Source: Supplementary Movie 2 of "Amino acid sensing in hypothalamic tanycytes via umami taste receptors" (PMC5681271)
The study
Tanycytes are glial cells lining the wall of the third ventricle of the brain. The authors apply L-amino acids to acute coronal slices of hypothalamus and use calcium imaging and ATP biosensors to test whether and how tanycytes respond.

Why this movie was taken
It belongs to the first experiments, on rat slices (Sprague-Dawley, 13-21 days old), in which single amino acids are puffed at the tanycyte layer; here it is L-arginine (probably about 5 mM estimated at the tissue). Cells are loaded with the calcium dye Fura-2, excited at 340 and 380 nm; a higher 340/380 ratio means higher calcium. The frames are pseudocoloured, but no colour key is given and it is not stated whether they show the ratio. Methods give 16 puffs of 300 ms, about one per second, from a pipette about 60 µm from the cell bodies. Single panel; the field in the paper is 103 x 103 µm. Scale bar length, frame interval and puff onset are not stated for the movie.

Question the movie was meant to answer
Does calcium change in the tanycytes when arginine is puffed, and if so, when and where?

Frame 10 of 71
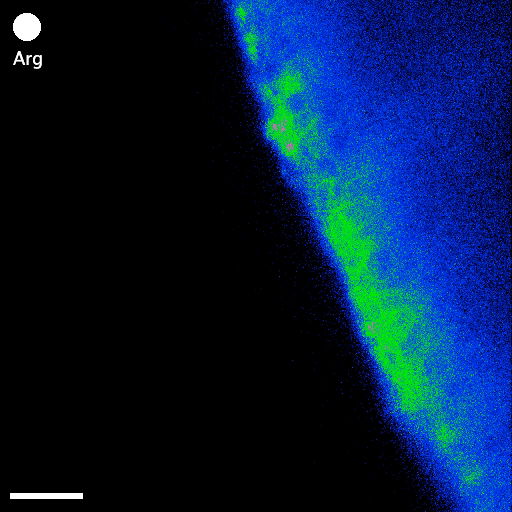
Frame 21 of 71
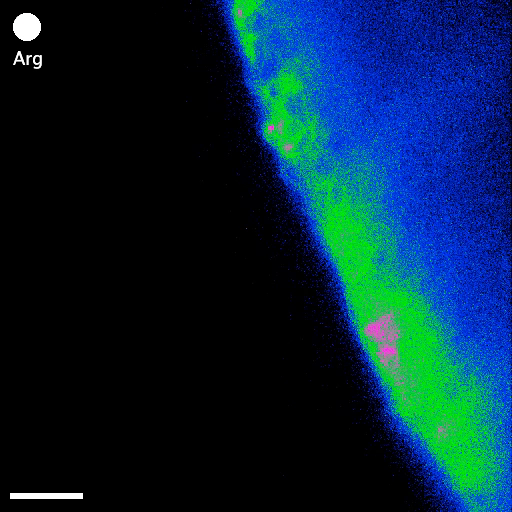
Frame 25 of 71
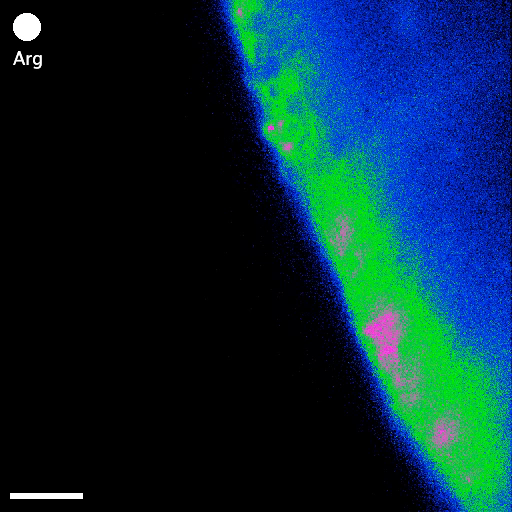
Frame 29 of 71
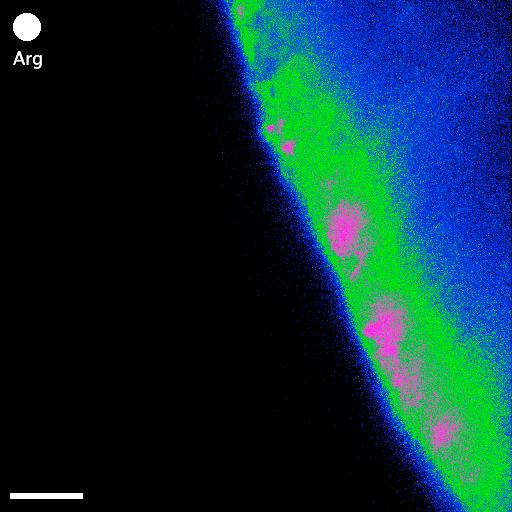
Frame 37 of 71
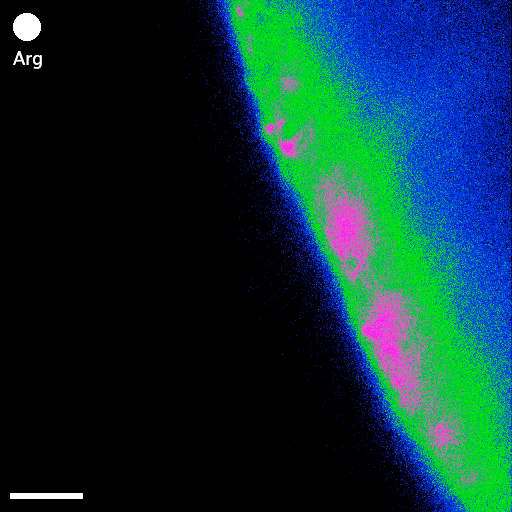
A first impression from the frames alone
Tanycytes start responding at separate sites and the wall between fills in later. Seen: the leading group and a far-end wall cell about 70 µm away both rise by frame 17. The cluster between them changes little until frames 29-37. A simple radial front of arginine, or one ATP wave leaving the leaders, should not skip the nearer cells. Inference: sparse high-sensitivity cells may act as starters, with neighbours recruited later. A signal entering from outside the field, or uneven arginine flow, could give the same order.

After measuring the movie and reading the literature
One distant cell responds before the wave arrives
When arginine is puffed onto the lining of the brain's third ventricle, one cell about 70 µm from the main responding group raises calcium at about the same time as that group, several seconds before the cells lying between them.

The tests that would settle the cause (repeat puffs, a tracer, a wider field, blockers) cannot be run on these movies. What follows is about order in time; the cause is inferred.

Tanycytes line the third ventricle, and here their calcium rises when arginine is puffed at them. The reader saw a lower group and a far-end cell respond first, and the cluster between them later. That is correct. The film holds only 18 different images, about 3 s apart if the dot marks the 30 s puff. The slice shifts by about 1.3 µm during the puff, so each cell was tracked. One leader rises at frame 13. The second leader, a site near the bottom and the far-end cell rise at frame 17. That is 4 of 9 cells followed. The middle and all three upper-cluster cells are still nearly flat then, and rise mostly at frames 25-37.

A check went against part of my first reading. I had thought the gap filled from both ends. The steepest rise instead climbs one way, from the lower group to the top, and below the wall nothing spreads down from the far-end cell. Its neighbour's small early rise can be blur. The far-end cell steps up early, holds, and rises again when the main wave arrives. So the picture is one isolated early cell plus one travelling rise.

The other movies disagree with each other. With alanine, several separated cells lead, and 3 of 4 gaps between followed cells come later than both neighbours, one only narrowly. With lysine there is one start at the top edge. Separate early cells are thus seen in 2 of 3 movies, with a different amino acid in each.

Sensitive starters with ATP recruiting the rest is the likeliest account, at about one half. The far-end cell touches the image edge, and a patch of tissue near the top also rises early, so a signal from outside the field remains possible. Uneven arginine flow is not excluded.

The paper calls the response a wave, plots fast and slow cells together and counts them, but does not show where they sit. The nearest paper, PMC5363357, already separates a local first response from a spreading ATP-driven one for sweeteners. What is left is a spatial detail for amino acids, resting on one edge cell in arginine and a few cells in alanine.

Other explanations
1. Signal arriving from above the field (about 0.3). For: the far-end cell lies at the edge; a parenchymal patch near the top (x415,y25) rises early, 0.50 to 0.87 by state 6, while mid-parenchyma goes 0.72 to 0.90. Against: no clear downward front follows in the deeper band, and isolated alanine leaders lie inside the field.
2. Uneven arginine delivery (about 0.15 as sole cause). For: no tracer, and puffing moves the tissue; lysine looks like one zone. Against: single-cell leaders beside lagging neighbours in alanine.
3. Motion or focus (under 0.05). The main shift comes at states 2-3, the far-end step at state 4, and the cell stays high (2.31) at state 14 after the tissue has moved back; it survives single-ROI re-registration.
4. Colour scale or dye loading (under 0.05). Order holds when scaled to own peak, although the lag shrinks with a fixed threshold.

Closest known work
PMC5363357 (Glia 2017, same group; opened at keyword passages) is nearest. Same: a small primary response that does not appear to propagate, then a large ATP/P2Y1-dependent response that spreads along the layer; two tanycytes in one slice with only one or the other; 292 of 555 tanycytes responding to glucose; waves spreading radially. Differs: sweeteners and glucose; the passages read do not map separated early cells. Here leaders are fast and large, not small primaries.
PMC5681271 (source, opened): wave, fast and slow cells, P2 dependence, patchy Tas1r1.
Frayling et al. 2011: not opened; described in PMC5363357 as an ATP-carried wave between neighbouring tanycytes.
PMC6275304: not opened, abstract opening only; connexin-43 coupled tanycytes. The source paper found no reduction with a connexin-43 peptide (Fig. 5D).
Left as new: the position and order of early cells for amino acids.

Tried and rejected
Two fronts closing in from both ends: claimed in my first draft from the cell-body band, withdrawn because the deeper band and the steepest rise run one way and the neighbour's early signal can be blur. Motion, focus or edge entry as cause of the far-end step: rejected. Dye loading or display threshold: rejected. Early spot in the upper cluster: lost after local re-registration. First straightening with a wrong wall edge was redone. Hits inside the scale bar and dot were discarded.

